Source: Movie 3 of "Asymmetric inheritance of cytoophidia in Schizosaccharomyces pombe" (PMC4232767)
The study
The authors tag the metabolic enzyme CTP synthase (Cts1) with YFP at its own locus, under its own promoter, in Schizosaccharomyces pombe, and follow by confocal microscopy the filamentous structures it can form, called cytoophidia, which may be cytoplasmic or nuclear.

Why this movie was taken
It is a live recording of cells passing from G2 through mitosis, cytokinesis and separation. Bright greyscale signal is CTP synthase-YFP; cell bodies appear as dim grey rods. There is no separate marker for the nucleus or cell wall. Single panel, 63x objective, cells in a glass-bottomed dish, frames about 2 min apart, clock printed as h:min:s, scale bar 0 to 10 µm.

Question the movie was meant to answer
Where is the CTP synthase structure in a cell before division, and where is it during and after division?

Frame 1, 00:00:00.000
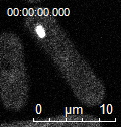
CTP synthase makes CTP from UTP, ATP and glutamine, supplying RNA, DNA and phospholipid synthesis. The enzyme works as a tetramer, and in many organisms tetramers can stack into filaments that bundle into a cytoophidium, so a cell's enzyme pool is split between soluble and assembled forms. Because Cts1 carries YFP at its own locus, both forms are visible here at native expression. Fission yeast grows at its tips, keeps its nucleus near mid-cell through G2, then divides medially at about 14 µm. A single large assembly poses a problem at that division: it could be inherited by one daughter, be split, or be dismantled and rebuilt.

The central cell is an undivided rod about 15 µm long, with one end close to the image edge. That length is consistent with late G2, and no septum or constriction is visible. Its assembled Cts1 is concentrated in one compact, saturated body, a little under 2 µm long, lying beside the cell's flank about 3 µm from one end. That position, well away from mid-cell, suggests a cytoplasmic cytoophidium, though without a nuclear marker this is an inference. Dim Cts1-YFP fills the rest of the cell, probably soluble enzyme plus some autofluorescence. The neighbouring cell shows only diffuse signal in this view, so its structure may be absent or out of focus.

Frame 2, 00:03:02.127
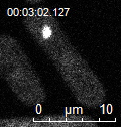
The cytoophidium is not fixed against the cell's flank. In three minutes the assembled Cts1 has shifted about 0.8 µm, mostly across the cell's width, so it now lies nearer the long axis and is turned to a different angle. It remains one compact body in the same half of the cell, away from mid-cell, with no sign of splitting or shedding pieces. Its ragged outline may come from movement during the scan, so I would not read it as disassembly.

A dense filament bundle this size probably drifts by thermal motion and cytoplasmic stirring, and two time points cannot reveal any directed transport. The cell may also have rolled about its long axis, which would carry a flank-lying structure toward the midline in this view; the neighbouring cell clearly shifted too. Diffuse Cts1-YFP looks unchanged, and no septum or constriction is visible, so the cell has not visibly begun to divide.

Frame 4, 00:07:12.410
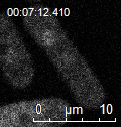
The cytoophidium has probably left the focal plane rather than dissolved. It was still a compact, saturated body at 5 min, with a smooth outline and a new tilt, which supports reading the earlier raggedness as motion. By 7 min only a faint haze about 2 µm across remains in the same half of the cell, slightly nearer mid-cell.

Depolymerisation within two minutes would release a large pool of Cts1 tetramers, and freely diffusing protein should spread through a cell this size in seconds. A lingering local haze fits better with blur from a bundle lying above or below the plane. The neighbouring cells have also shifted and show different profiles, so the cells or focus moved. Partial disassembly into small, loosely clustered filaments remains possible; a sharp body reappearing here would favour defocus, though rapid reassembly could look similar. No septum or constriction is visible, so this loss cannot yet be tied to division.

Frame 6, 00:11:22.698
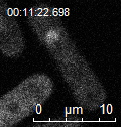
The central cell most likely still holds its assembled Cts1 as one cytoophidium that is coming back toward the focal plane. The local haze persists at 9 min, then by 11 min sharpens into a brighter spot about 1.5 µm across, though still far dimmer than the saturated body seen earlier. It keeps roughly its place along the cell, about 11 µm from the far tip, as expected if the bundle stayed put while its height changed. The surrounding diffuse Cts1-YFP stayed level while the body was faint, which argues against a large release of tetramers.

Regrowth from a partly dissolved bundle remains possible, but the diffuse pool has not fallen as the spot brightened. The neighbours support movement, since one has shifted away and another has swung round, so these cells are loosely held. The central cell shows no septum or constriction, and nothing yet indicates mitosis.

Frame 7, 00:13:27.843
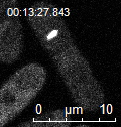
The central cell has kept its cytoophidium: the assembled Cts1 is again one saturated, sharp-edged body about 1.7 µm long and 0.8 µm wide, where the blurred spot lay and still about 11 µm from the far tip. Recovery of nearly its original length at that site strongly favours a bundle that left the focal plane and returned. Dissolving and rebuilding a similar body within minutes remains possible but less likely, because the diffuse Cts1-YFP did not rise when the body faded, and its small dip as the body returned is within its usual variation between time points.

The bundle now lies almost across the cell's long axis. It therefore probably swings fairly freely in the cytoplasm, although cell rolling could contribute; the neighbour has again shifted by about a micrometre. That neighbour's round, dim interior patch is a compartment holding less Cts1, perhaps a vacuole or the nucleolus; without a marker its identity is open.

The central cell still shows no septum or constriction, so its single cytoophidium remains off-centre in one half before visible division.

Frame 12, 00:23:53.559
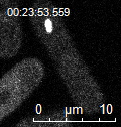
The central cell still keeps its assembled Cts1 in a single cytoophidium, which has turned from nearly across the cell to within roughly 20° of its long axis. Most of the turn came in the first eight minutes and then levelled off. The bundle has also moved about 1.2 µm toward the nearer cell end, but the neighbouring cell shifted the same way by roughly half that, so only part of this is travel through the cytoplasm. A loosely held filament bundle, driven by thermal motion and cytoplasmic stirring, would probably behave this way, though cell rolling could contribute.

Around 17 min the body became a shorter, ragged spot, and two minutes later it was saturated again. The diffuse Cts1-YFP did not visibly rise, which again favours tilting or defocus over disassembly. Its length is back near 1.8 µm. With no septum or constriction visible, the structure remains whole and off-centre before visible division.

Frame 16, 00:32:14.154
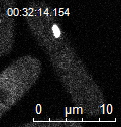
The cytoophidium remains one intact structure, wandering within its half of the cell as CTP synthase stays assembled. It moved little at first, then travelled about 1 µm toward mid-cell between 28 and 30 min, while the neighbouring cell barely shifted, so this step is probably real movement through the cytoplasm. It undoes most of the earlier drift toward the near end, which fits loosely confined, undirected wandering better than steady transport.

The bundle swung past the cell's long axis by about 26 min, then eased back to within about 15° of it. It now lies beside the flank, where the cortex may limit its turning. Its 1.7 µm length and the diffuse Cts1-YFP are little changed, giving no sign of net assembly or loss.

The cell now measures about 16.5 µm, so it has probably still been growing, although a change of tilt could add to this. A faint zone of diffuse Cts1-YFP, roughly 20% brighter than the far half, sits at mid-cell, where an undivided nucleus would be; it is probably enzyme in or around that nucleus. The bundle lies about 4 µm away from it, which fits a cytoplasmic cytoophidium. No septum or clear constriction is visible.

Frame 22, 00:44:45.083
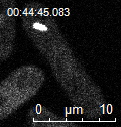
The cell still keeps its assembled Cts1 in one mobile cytoophidium, which has left the flank and swung out of line with the cell. It turned roughly 50° in the first four minutes, through the long axis and out the other side, reached about 50° off-axis by 40–42 min, and now lies near 40°. Any restraint by the cortex was therefore brief.

The bundle also moved about 2 µm, ending near the cell's midline and closer to the nearer end. About 1 µm of that came in the last two minutes, when the loosely held cells also shifted, so cell movement or rolling may contribute. Having reversed its last move toward mid-cell, it still looks like it is wandering rather than being steadily transported.

The body thickened briefly near 42 min, then was slim again and about 1.8 µm long, which suggests tilt or defocus rather than added filaments. Diffuse Cts1-YFP shows no clear change. With no septum visible, the undivided structure remains far off-centre, so medial division from here would probably leave it with one daughter.

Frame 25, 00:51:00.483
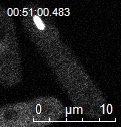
The cytoophidium remains a loosely held bundle of assembled Cts1, turning back and forth rather than settling into one orientation. It swung to within roughly 10° of the cell's long axis by 47 min, was about 35–40° off again by 49 min, and is now nearly aligned. Such reversals fit thermal motion and cytoplasmic stirring better than a steady pull, and suggest no rigid anchor, although cell rolling could contribute.

Its centre moved about 0.5 µm toward the nearer cell end, mostly between 47 and 49 min, then changed little. In the last two minutes the neighbours shifted sharply while the central cell stayed nearly in place, so the final turn is unlikely to be simple rotation of the whole cell in the plane.

The bundle looked ragged at 49 min but is smooth and close to 2 µm long again, so there is no clear disassembly. The diffuse enzyme has changed its pattern, however: the mid-cell zone, about 20% brighter than the far half at 45 min, is now almost level with it. If that zone marks the nucleus, the nucleus may be changing as mitosis begins, though a shift in focus could also hide it. With no septum or constriction visible, the enzyme structure remains single and far off-centre.

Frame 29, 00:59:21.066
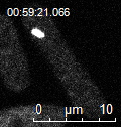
The assembled Cts1 remains one free-moving cytoophidium, which has wandered back toward mid-cell and over to the flank, undoing much of its recent drift toward the near end. It travelled about 1.2 µm in the first two minutes, roughly 0.5 µm further in the next two, then came partway back and nearly stopped. The neighbours shifted too, so cell movement may contribute. However, the central cell's outline shows no matching shift, so much of this is probably real movement through the cytoplasm.

The bundle began nearly aligned with the cell and turned in stages after 53 min, ending about 25° off-axis. It was still turning between 57 and 59 min while its centre barely moved, as expected if no rigid anchor fixes its angle.

It remains about 1.8 µm long, and diffuse Cts1-YFP does not rise, giving no evidence of disassembly. With no septum or constriction visible, the structure is still whole and confined to one half of the undivided cell.

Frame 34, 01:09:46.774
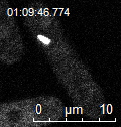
The assembled Cts1 is still a single cytoophidium, now wandering along the flank and edging toward mid-cell. It advanced in small steps totalling about 1 µm by 65 min, went back roughly 0.6 µm in the next two, then moved forward by a similar amount. The central cell's outline also seems to have shifted slightly, so not all of the net 1 µm is travel through the cytoplasm. A reversal that large argues against steady transport toward the division site.

The bundle stayed by the flank but still turned, coming within about 10° of the cell's long axis at 65 min before swinging back to near 30°. The cortex may limit its sideways movement, but it evidently does not fix the bundle's angle. Its length holds near 1.8 µm.

The diffuse enzyme no longer shows a brighter zone at mid-cell. Instead, from about 61 min, a zone 10–35% brighter has appeared beyond the bundle, about 3 µm from the near end, with a weaker rise toward the far end. That pattern is what two nuclei moving apart in anaphase would give, so the nucleus has probably divided, with one daughter nucleus passing the intact bundle. Without a nuclear marker this is tentative. A faint dark line at mid-cell at the end of the interval is too weak to call a septum.

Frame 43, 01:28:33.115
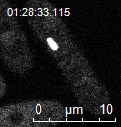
The central cell is now building its septum while its assembled Cts1 stays in one cytoophidium to one side. A thin dark line, faint in the first minutes of this interval and clear by 1 h 18 min, crosses the cell about 9 µm from the far tip, close to its middle. Septum wall excludes Cts1-YFP, so this is most likely the septum, though there is no wall marker.

Two brighter zones of diffuse Cts1-YFP now lie on either side, each roughly 4 µm from the line; the one in the far half is about 20–30% brighter than its surroundings. In other fission yeast cells, telophase nuclei lie 3.3–4.3 µm from the septum (PMC5993333), so these are probably the two daughter nuclei. The bundle sits between one of them and the septum.

The bundle came nearly into line with the cell within two minutes, swung roughly 20° past the axis by 1 h 22 min, then returned to within about 10°, beside the flank. Its centre came about 1 µm closer to the septum line, from about 3.2 to 2.1 µm, so it did travel through the cytoplasm as well as rock. Its 1.8–2 µm length is unchanged, so mitosis and early septation are proceeding without visible disassembly.

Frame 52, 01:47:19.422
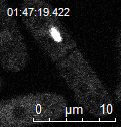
The cell is dividing medially, and its cytoophidium lies wholly on one side of the division site. The septum line stays in place about 9 µm from the far tip, spans the cell and has deepened, with a slight notch at one flank; whether the wall is complete is unclear. In fission yeast the septum begins to grow in early anaphase B and advances mainly after telophase starts (PMC5993333), so a line this full, with a zone of diffuse Cts1-YFP about 4 µm from it in the far half, suggests mitosis is over, though there is no nuclear marker to show it.

The bundle swung to about 35° off the cell's axis by 1 h 37 min, then back past it, and is now nearly aligned. It also crossed toward the opposite flank, so it is still mobile beside the septum, and has drifted back from about 2 µm to 2.8 µm away. A brief ragged spot at 1 h 41 min recovered fully, favouring tilt or defocus over disassembly. The other half shows only diffuse enzyme, suggesting whole, one-sided inheritance, although a body outside this plane could be missed.

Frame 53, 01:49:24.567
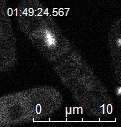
The dividing cell still holds its assembled Cts1 in one cytoophidium on the same side of the division site, but the bundle is probably slipping out of focus. It is dimmer and ragged, with a haze around a core still nearly 2 µm long. Diffuse Cts1-YFP does not visibly rise, and similar ragged phases recovered earlier, so tilt or defocus fits better than disassembly, though partial loosening cannot be excluded.

The bundle moved about 0.8 µm, but its half of the cell shifted the same way by a similar amount and its distance from the septum, about 2.8 µm, did not change, so little of this is travel through the cytoplasm.

The septum line is still there and as deep as before, so the two halves remain walled off and joined. Two bright Cts1 bodies, about 6 µm apart, have come into view at the image edge as cells shifted, but whether they share one cell is unclear.

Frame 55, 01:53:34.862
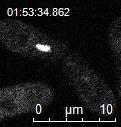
The two daughters are probably coming apart, with the cytoophidium whole in one of them. The septum and its flank notch were sharp at 1 h 51 min, with the cell still straight. Two minutes later, the daughter holding the bundle had swung about 25–30° while its sister barely turned, leaving the pair bent at the division site with a dim gap between them. In fission yeast, glucanases digest the primary septum (PMC5127554), and turgor probably helps push the new ends apart, often abruptly. That fits this speed, though the hinge may not be fully broken. The septum had been clearly visible for about 35 minutes.

The bundle regained its sharp edges and roughly 2 µm length, supporting defocus over disassembly. It turned about 50°, roughly half with its daughter, so it still rotates inside. It lies about 3 µm from the new end. The sister shows diffuse Cts1-YFP and only a faint patch, too weak to call a cytoophidium and lying mid-cell, where its nucleus would be. This strengthens the case for one-sided inheritance.

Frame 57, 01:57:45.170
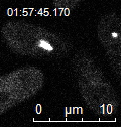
The two daughters appear to be parting, with the cytoophidium still whole in one of them. A gap of about 1–1.5 µm has opened between their new ends, and the sister turned roughly 10–15° further while the bundle-holding daughter kept nearly the same angle. However, the bundle-holding daughter is dim and probably out of focus at its new end, so the gap may look wider than it is and a remaining wall hinge cannot be excluded. The daughters measure about 9 and 8 µm, so the division was close to equal in size although the visible assembled Cts1 went to one side.

The bundle held its angle for two minutes, then turned about 20° while its daughter barely moved, so it is still loosely held inside. It remains nearly 2 µm long, about 3 µm from the new end; its thicker, hazy end probably reflects tilt.

The sister shows only diffuse Cts1-YFP and the same faint mid-cell patch, no brighter than before, so there is no clear rebuilding yet, although an out-of-focus structure remains possible. A neighbouring cell's own cytoophidium appeared as a short rod, then as a spot, probably by tipping end-on.

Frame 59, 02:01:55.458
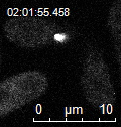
The daughters look further apart, and the whole visible cytoophidium has stayed with one of them. The sister has turned roughly 15° more and the gap between the visible new ends has widened to about 2.4 µm. Both new ends are dim, however, so part of that gap is probably defocus, and the view does not settle whether a wall hinge still joins the pair.

Inside its daughter, the bundle has moved up to 1 µm toward the new end, mostly in the first two minutes; most of its later movement matches a shift of the cell itself. The bundle first looked shorter and thicker, then developed a haze at the side facing the new end. The cell and bundle are probably tilting out of focus there. Diffuse Cts1-YFP does not rise, so disassembly is less likely.

The sister's faint patch is no longer visible, leaving only diffuse enzyme, so there is no sign of early rebuilding. The neighbour's cytoophidium also left view as that cell moved.

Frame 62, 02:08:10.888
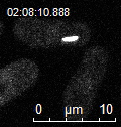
The cytoophidium has come through division whole: the assembled Cts1 is again one sharp, saturated bundle about 2.1 µm long in the same daughter. It regained its full length by 2 h 04 min, when that daughter's dim new end also came back into view. This supports tilt or defocus rather than disassembly. The bundle then turned about 25° over four minutes while its daughter barely rotated, so it is still loosely held. Its centre stayed about 2.5 µm from the new end, with no clear travel through the cytoplasm.

The sister swung about 35° by 2 h 04 min, and with both new ends in focus they lie within about 1 µm of each other, touching or nearly so. The pair may therefore still be hinged at the division site, or simply in contact. Both daughters now measure roughly 9–9.5 µm, more likely better focus than growth.

About 15 minutes after the pair first bent apart, the sister shows only diffuse Cts1-YFP, slightly brighter at mid-cell where its nucleus would lie, so it has no visible rebuilding in this plane.

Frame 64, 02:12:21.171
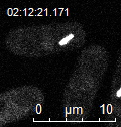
The two daughters keep their unequal shares of assembled Cts1, with the cytoophidium still whole in one of them and no sign of remodelling after division. The bundle remains saturated and about 2.1 µm long, and its centre stays about 2.4–2.5 µm from the new end. It turned about 25–30°, and its daughter pivoted by roughly 12° in the same direction, so about half of this is rotation through the cytoplasm. A slight haze at one end at 2 h 10 min cleared two minutes later, as focus or tilt would explain.

The new ends stay within about 1 µm of each other as that daughter pivots, so a remaining hinge or simple contact are both possible.

The sister shows no bundle in this plane. Faint, broad brightening, roughly 30–40% above its surroundings, lies near mid-cell in both daughters. The matching position suggests diffuse enzyme in or around each nucleus rather than new filaments. A neighbour's own cytoophidium has entered view as cells shifted.

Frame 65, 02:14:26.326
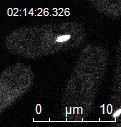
The daughter that inherited the cytoophidium still holds its assembled Cts1 as one mobile bundle, now turned to within about 10° of that cell's long axis. It rotated roughly 20° while the daughter's outline turned only a few degrees, so most of this is movement inside the cell. Its centre also moved about 0.3 µm away from the new end, to about 2.8 µm from it, small enough for random wandering. The bundle is slightly shorter, near 1.8 µm, with one tapered, ragged end. As diffuse Cts1-YFP does not rise, tilt is likelier than disassembly.

The sister still shows no bundle in this plane. The faint mid-cell brightening in both daughters is weaker, about 20% above its surroundings, but still in the same place. That fits diffuse enzyme in or around the nuclei, seen at a slightly different focus, rather than filaments forming. The new ends remain within about 1 µm of each other.

A neighbour's cytoophidium now appears about 2.5 µm further along the image edge, but nearby cells shifted too, so its own travel cannot be separated from theirs.

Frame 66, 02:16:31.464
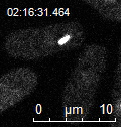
The bundle-holding daughter ends the recording with its assembled Cts1 still in one intact, mobile cytoophidium. The bundle turned back by about 15°, reversing the previous swing, while the daughter's outline pivoted only a few degrees. It now lies roughly 20–25° off that cell's long axis. Its centre moved only about 0.2 µm, toward the flank, and its length stays near 1.8 µm with both ends now sharp, supporting tilt over disassembly for the earlier ragged end.

The sister still shows no bundle about 23 minutes after the pair first bent apart. Its faint mid-cell brightening persists, so it more likely reflects diffuse enzyme in or around the nucleus than noise, and it does not identify a new filament.

In this plane, one structure stayed off-centre before division and passed whole to one daughter; passive inheritance from that position is probably enough to explain this. The neighbour's cytoophidium is mostly out of view after nearby cells shifted, so its apparent loss is not disassembly.

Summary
Cts1 tetramers can stack into filaments that bundle into a cytoophidium, leaving the rest of the enzyme diffuse. The central cell, about 15 µm long at first and about 17 µm at division, held one visible cytoophidium, about 1.7–2 µm long, in one cell half from 0:00. It drifted and turned back and forth, as expected for a loosely held bundle moved by thermal motion and cytoplasmic stirring, though cell rolling probably contributed. It faded around 7 min and was sharp again by 13 min. Diffuse Cts1-YFP did not rise, so defocus is likelier than disassembly.

A brighter zone of diffuse enzyme at mid-cell, probably at the nucleus, faded after about 45 min. Two zones, one in each half, were seen later (from about 1:01 near the bundle, from about 1:14 in the far half), so nuclear division probably fell between. A probable septum was clear from 1 h 18 min, with the bundle 2–3 µm to one side. The daughters bent apart at 1 h 53 min, and only one held the visible bundle. It stayed intact and mobile, roughly 2.5 µm from the new end, until 2 h 16 min. The sister showed only diffuse enzyme, and whether the wall hinge fully broke is unresolved. Passive inheritance from an off-centre position is probably enough to explain the outcome.

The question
Before division the visible CTP synthase structure lies off-centre in one half of the cell (0:00, 0:23, 0:59). During septation it lies wholly to one side of the probable septum (1:18, 1:47), and afterwards it is whole in one daughter (1:53, 1:57, 2:16).

The movie answers the question partly. One-sided inheritance of the visible structure is clear for this single cell. Its distance from the presumed nuclear zone suggests a cytoplasmic cytoophidium, but there is no nuclear marker to confirm that or the timing of mitosis, and the septum is inferred from a dark line. Other structures could lie outside the plane, and one division cannot show how often this pattern occurs.

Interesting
First, the bundle returned to nearly the same length through division. Subunit exchange may be slow, or assembly and loss balanced. Confidence is moderate for length, but saturation hides changes in mass or thickness. FRAP and unsaturated z-stacks would test this.

Second, the bundle was never seen crossing mid-cell, and it may have been overtaken by a nucleus. Before mitosis it lay between the presumed nucleus and the near end; by 1:18 it lay between a presumed daughter nucleus and the septum. If so, the two can pass each other, and the nucleus is not a complete barrier; slow wandering or the septum could be what kept the bundle on one side. Confidence is low to moderate, because the zones are only 10–40% brighter than their surroundings. Repeating this with a nuclear marker would settle it.

Third, the sister had no visible bundle about 23 minutes after bending, and its diffuse signal was about as dim as its sibling's, while a neighbour with no bundle in view was clearly brighter. Assembly may deplete soluble Cts1, so the sister would inherit a pool too small for rapid rebuilding. The recording may also simply be too short: in another division recorded in this study, the daughter without a visible body first showed a compact one about 50 minutes after the pair bent. This is speculative, because focus, autofluorescence and hidden bundles could mislead, and diffuse signal here fell by roughly a quarter over the recording, probably in part by bleaching. Longer z-stacks could compare diffuse signal with bundle mass and time any rebuilding, with modest Cts1 overexpression testing whether supply limits it.

